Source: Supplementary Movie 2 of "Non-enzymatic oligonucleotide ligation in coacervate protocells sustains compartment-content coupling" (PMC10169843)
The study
The authors mix a short self-complementary DNA (the 12-base Dickerson dodecamer, DD) with azoTAB, a positively charged azobenzene that light switches between two shapes, trans and cis. They test how salt and light affect the state of the mixture, as a cell-free model of membrane-free protocells. There are no cells in the sample.

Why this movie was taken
It is part of the basic description of how the mixture responds to light. UV light converts trans-azoTAB to cis; blue light partly converts it back. Here a DD/azoTAB solution already equilibrated under UV (cis form) is filmed under blue light. Single-panel transmitted-light optical microscopy in greyscale, with no fluorescent marker. The clock printed in the frames runs from 0 to 209 s; playback is ×2 real time up to 7 s, then ×8 (about 0.25 s, then 1 s per movie frame). Scale bar 20 µm. The salt concentration and the exact moment the blue light is switched on are not stated for this movie.

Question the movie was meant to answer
Does blue light change the appearance of the UV-equilibrated DNA/azoTAB solution, and if so how and how soon?

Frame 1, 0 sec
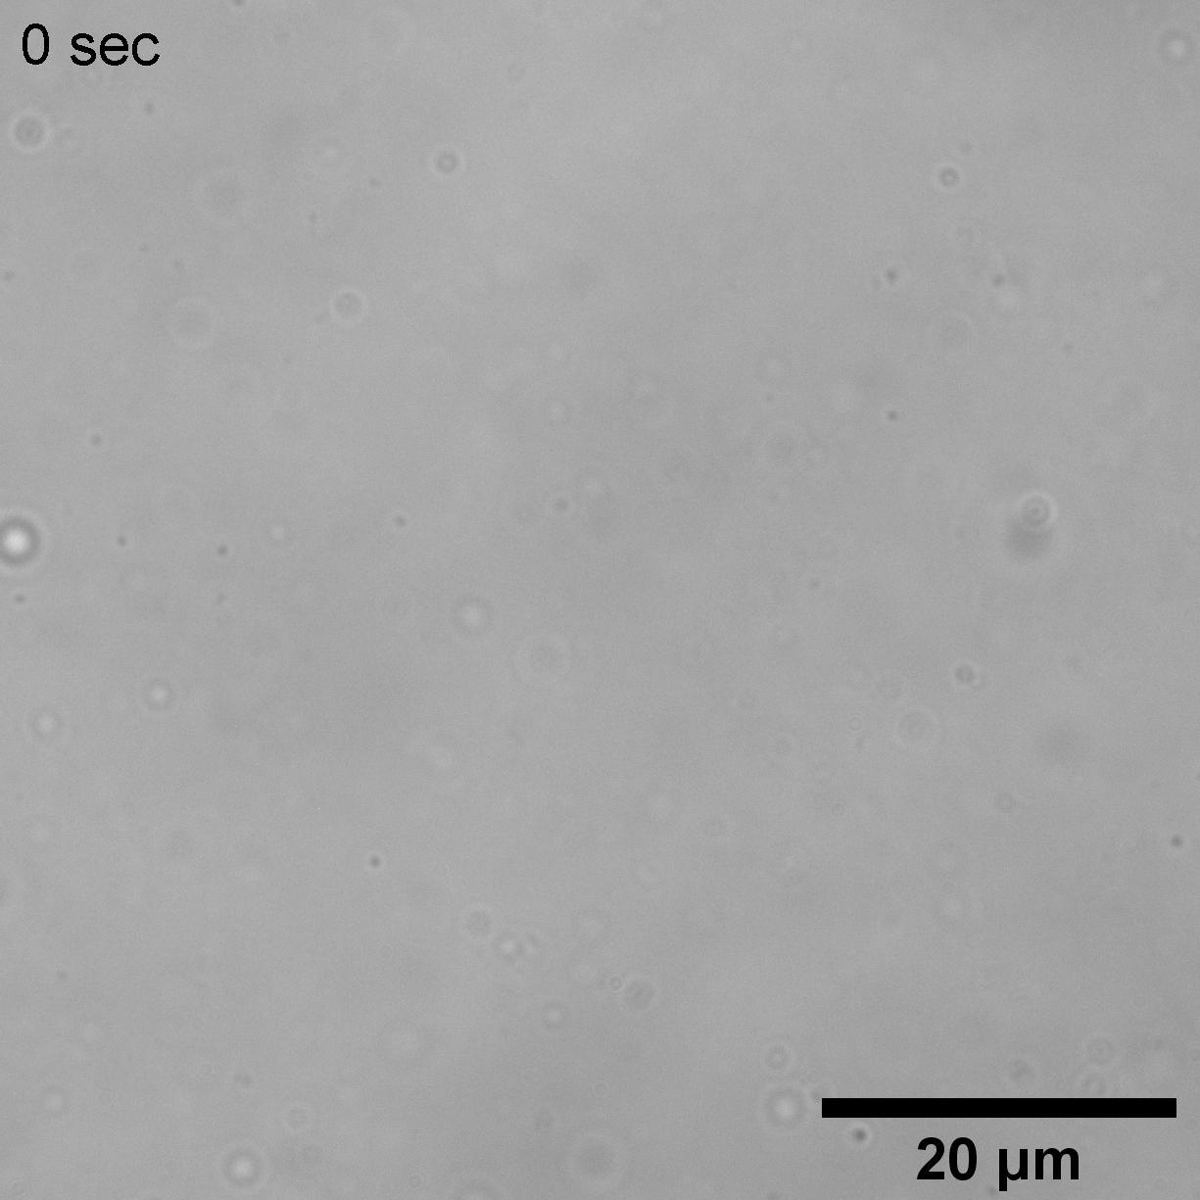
The system is a mixture of two molecules that can assemble without any membrane. The Dickerson dodecamer pairs with itself into a short, stiff duplex carrying phosphate charges along its backbone, and azoTAB is a small cation with a hydrophobic azobenzene tail. AzoTAB binds the phosphates and neutralises them. Whether the complexes then stay dissolved or condense into a dense DNA-rich phase depends on salt, which screens the attraction, and on the shape of the tail. In other DNA/azobenzene mixtures the flat, apolar trans form packs and stacks well and favours condensation, while the bent, more polar cis form packs poorly and weakens it. Blue light should return part of the cis pool to trans, so the experiment asks whether that molecular switch is enough to change the phase of the mixture.

At the start, the UV-equilibrated mixture is mostly one even phase. Contrast here comes from differences in refractive index, and most of the field shows none, so little dense phase of resolvable size is present. Sparse, roughly micrometre-sized or smaller specks, many ringed because they lie out of focus, are scattered through it. They could be small residual or newly forming droplets, or simply contaminants; one frame cannot tell. DNA and cis-azoTAB are probably mainly dissolved, as free molecules or complexes too small to see.

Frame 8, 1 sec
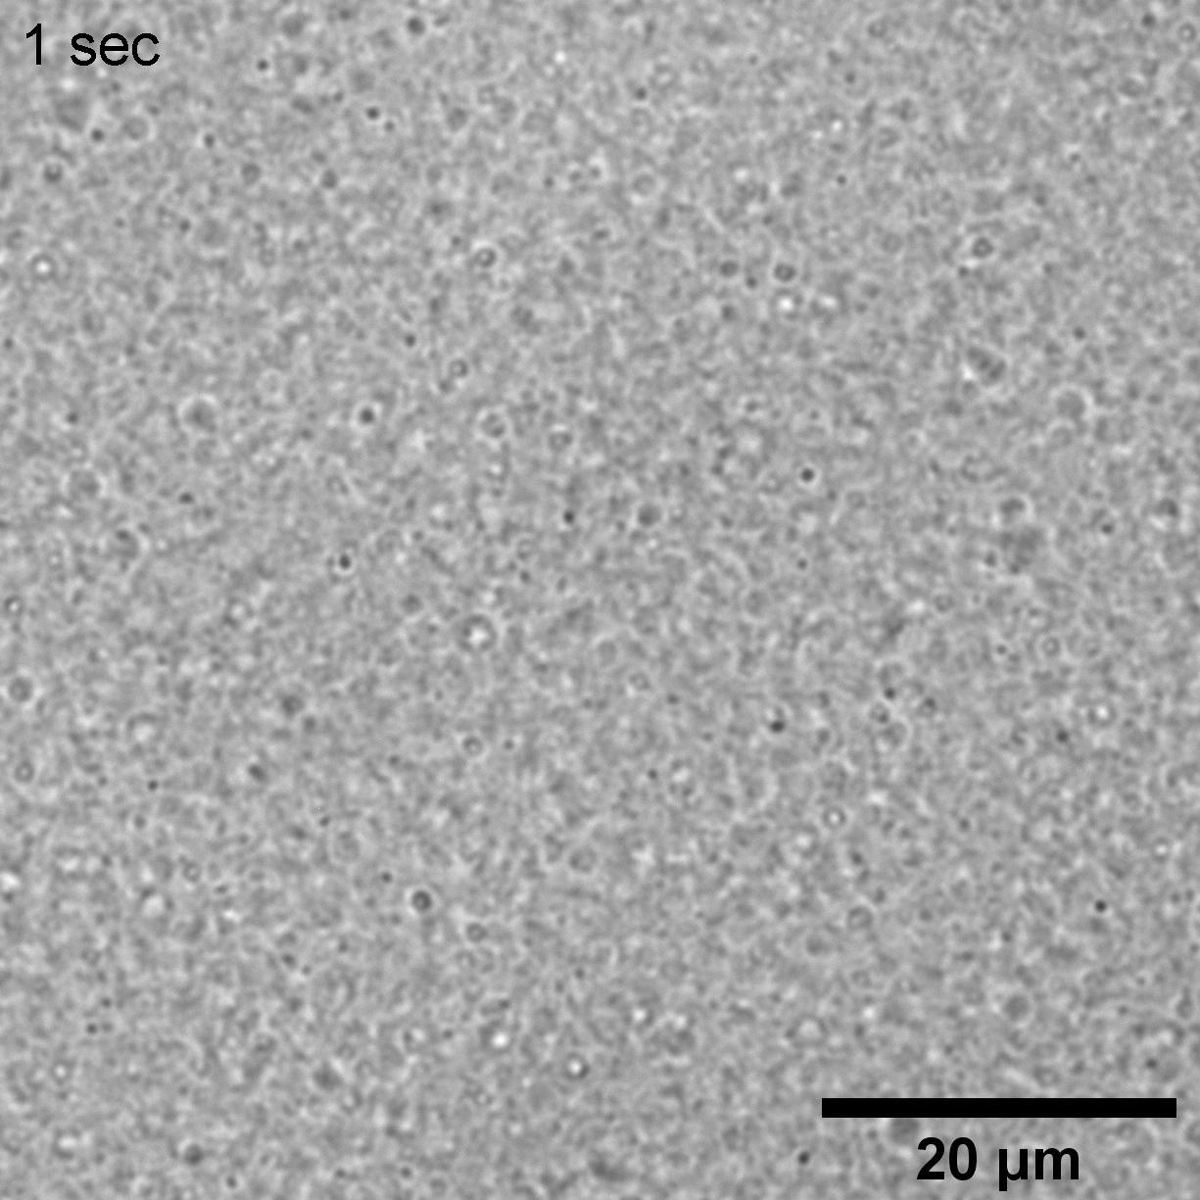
The mixture has demixed: DNA and azoTAB have condensed almost everywhere at once into a dense crowd of tiny domains. The solution stayed clear for most of this second, then a fine grain of sub-micrometre to roughly micrometre-sized spots filled the field within one recorded step, about 0.25 s. No front crosses the field, so the whole illuminated solution probably became unstable together, as expected if blue light returned enough azoTAB to trans to strengthen its binding and stacking on DNA. Short duplexes probably diffuse several micrometres in 0.25 s, so molecules could gather this fast. Many simultaneous nuclei or spinodal decomposition would both fit; the step is too short to separate them.

The switch-on time is unstated, so the true delay is unknown. The transmitted light rises evenly by about 0.4% one step before the grain appears, which might mark the lamp switching, but nothing identifies its cause. A cut in the recording could also hide intermediate stages. Roundness suggests liquid droplets, but fusion would be better evidence. The original specks did not multiply before the change, so they were probably not its early stage.

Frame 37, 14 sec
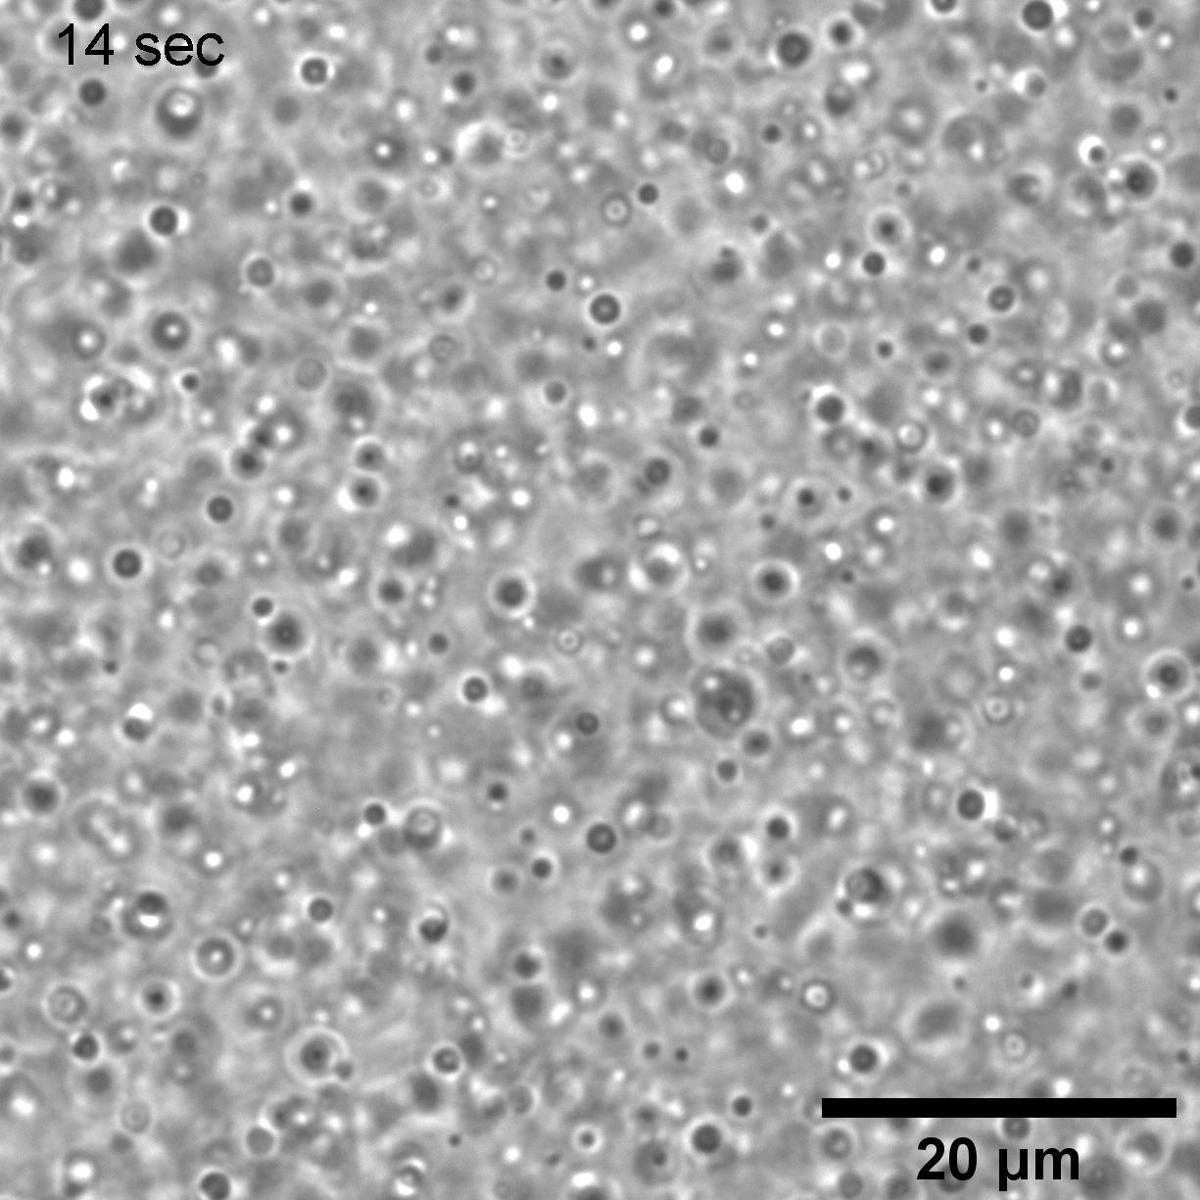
The new dense phase is coarsening: many tiny DNA/azoTAB domains are giving way to fewer, larger droplets. The grain strengthens into a crowd of roughly micrometre-sized spots by 3 s, so the first burst began condensation rather than completing it. Thereafter the spots thin out and clearer solution opens between them. By 14 s the sharply focused droplets mostly measure about 0.8-1.5 µm across and the largest a little over 2 µm; bright and dark ones probably lie at different heights.

Merging lowers the total interfacial area and its energy cost. Micrometre-sized droplets a few micrometres apart should meet by Brownian motion within seconds, so collision and coalescence probably dominate, although molecules passing from small droplets to large ones could contribute. No individual fusion can be followed here. Still, larger domains that stay round, instead of building branched clumps, favour a liquid coacervate over a solid precipitate. Growth is already slowing, as expected once droplets become fewer, farther apart and less mobile.

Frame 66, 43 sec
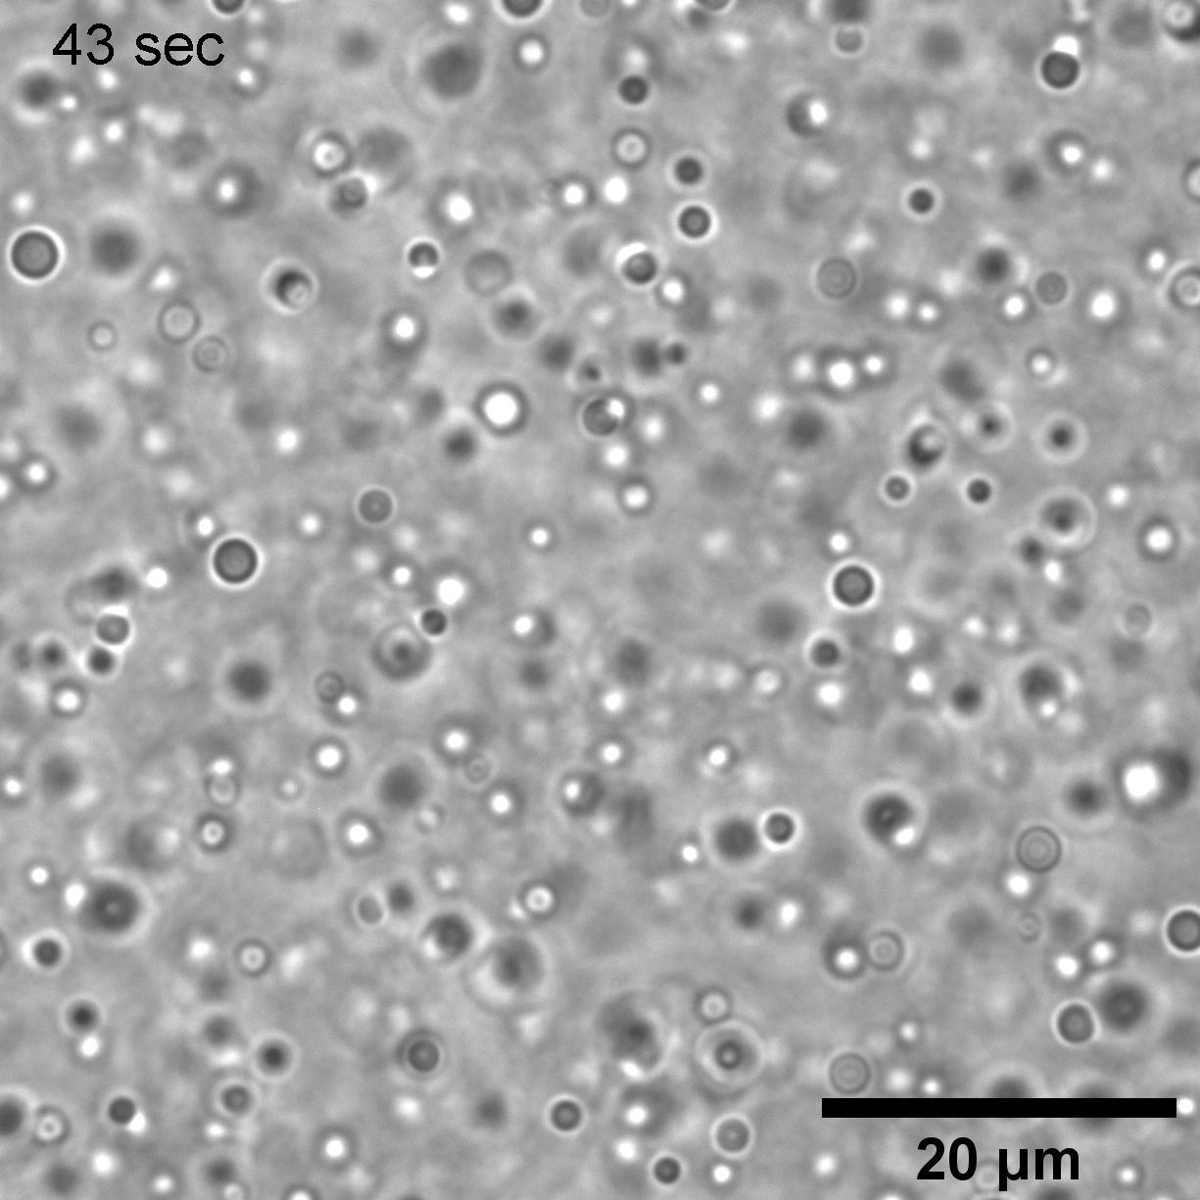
The DNA/azoTAB droplets keep coarsening, more slowly than in the first seconds. Their number in view falls steadily, to about half, and clear solution widens between them. Sharply focused droplets are now mostly about 1-2 µm across and the largest about 2.5 µm, roughly 1.2 times wider than at 14 s.

If the dense phase keeps a constant total volume, halving the droplet number should widen each by about 1.26 times, close to what is seen. So condensation is probably largely finished and existing material is being redistributed. Coalescence and molecular transfer from small droplets to large both predict such slowing growth and cannot be separated here, and droplets sinking out of the imaged layer could add to the thinning. Droplets remain round and separate, supporting a liquid, and nothing suggests redissolution while blue light presumably keeps enough azoTAB in trans.

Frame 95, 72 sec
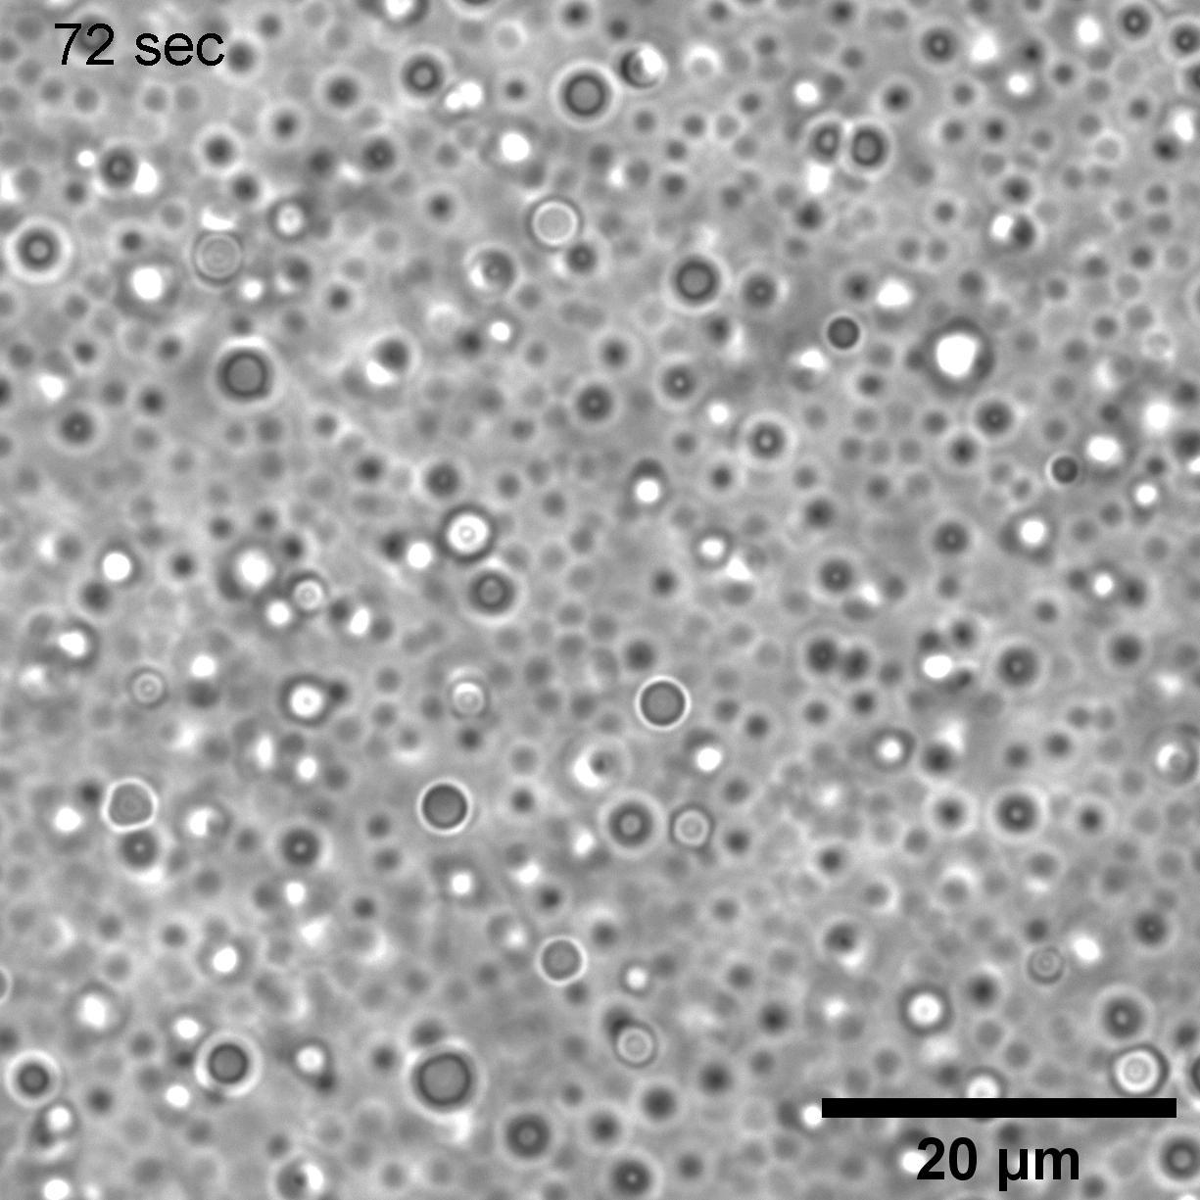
Many DNA/azoTAB droplets have collected at a surface, probably the glass floor, while others still drift in the solution above. A crowd of smaller droplets, mostly about 1-1.5 µm across, becomes clear by 67 s, but this is probably not new condensation: several were already faint and blurred at 62 s in the same places, so the focal plane probably shifted toward them. Their shared focus and fixed positions suggest a single attached layer, while free droplets change position between frames.

A 2 µm droplet slightly denser than water should sink roughly 0.1-0.2 µm per second, so settling within a minute is plausible; condensation directly on the glass would also fit. Attachment would slow coalescence and help keep these droplets small. The larger free droplets, up to about 3 µm, suggest continued coarsening. Loss to the surface may therefore explain more of the earlier thinning than I allowed, and droplet counts across this focus change cannot be compared.

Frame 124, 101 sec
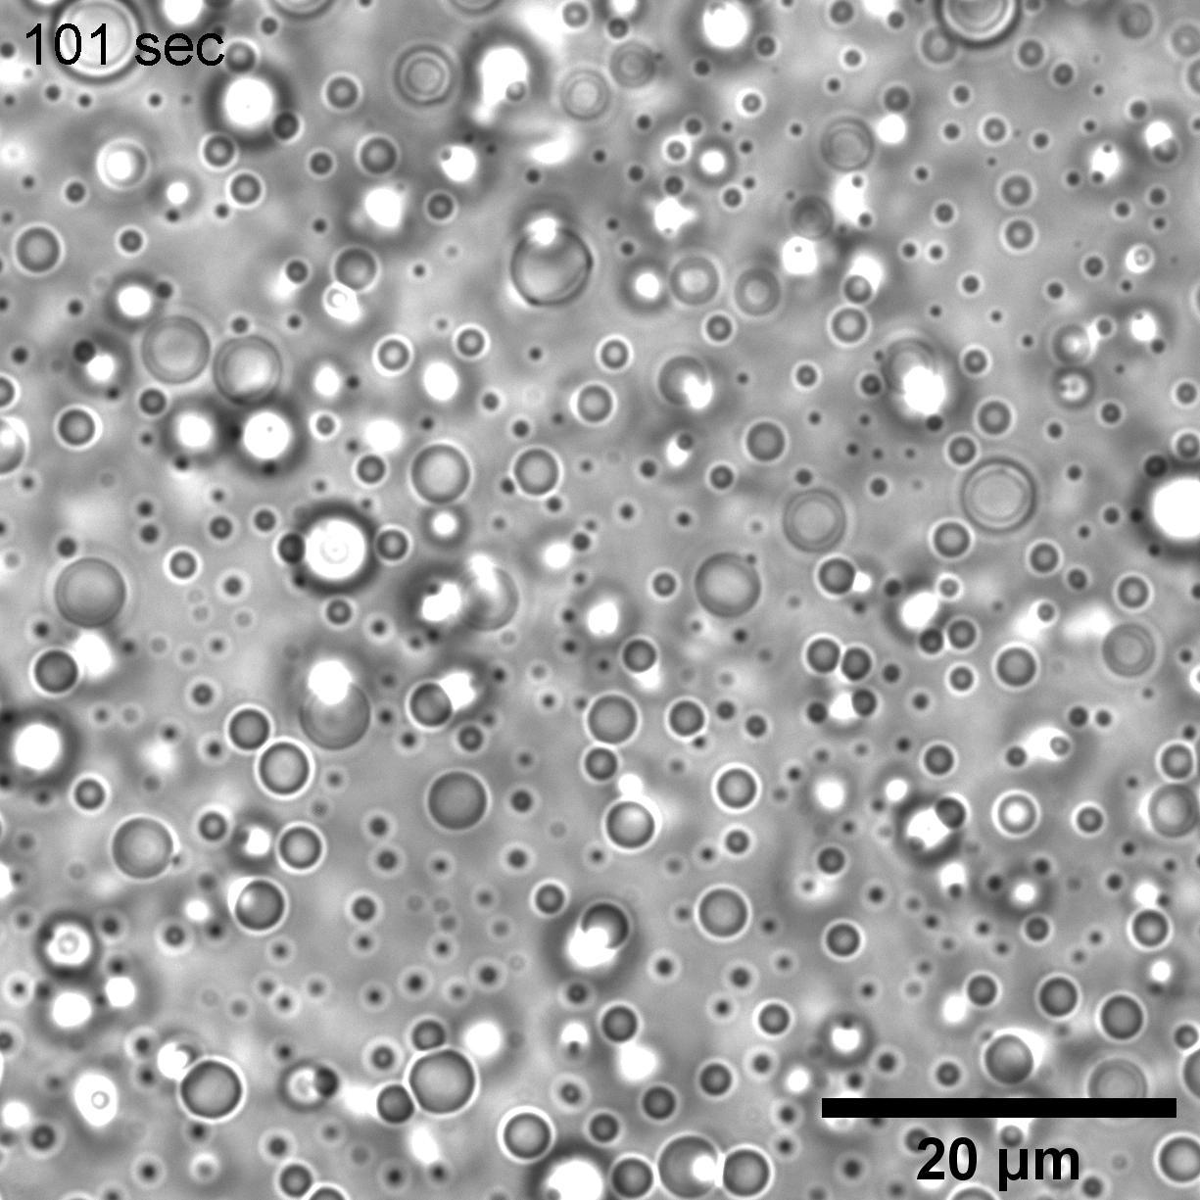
The attached DNA/azoTAB droplets now grow in abrupt steps, probably because settling brings dense phase to the surface and drives droplets together. One stays about 3 µm wide until 90 s, then becomes nearly 4 µm by 91 s as the droplet touching its edge disappears. Its volume about doubles within 1 s, as expected if it fused with that neighbour; other free droplets crowding it may have added material. Another widens from about 2.8 to 3.4 µm between 78 and 80 s as a free droplet lying over it vanishes. Attachment therefore does not prevent fusion.

The biggest droplets measure about 4-4.5 µm, against roughly 3.4 µm at 72 s. Brownian coalescence or molecular transfer, with diameter following about the cube root of time, predicts only a 1.1-fold gain, though drift of the focus toward the surface makes this comparison rough. Sinking speed rises with diameter squared, so large droplets should overtake and collect smaller ones and reach the surface first.

Many droplets keep the same neighbours and positions for all 29 s, strengthening the case for an attached layer. Small attached droplets become sharper and sparser; focus drift, absorption by neighbours or shrinkage could contribute.

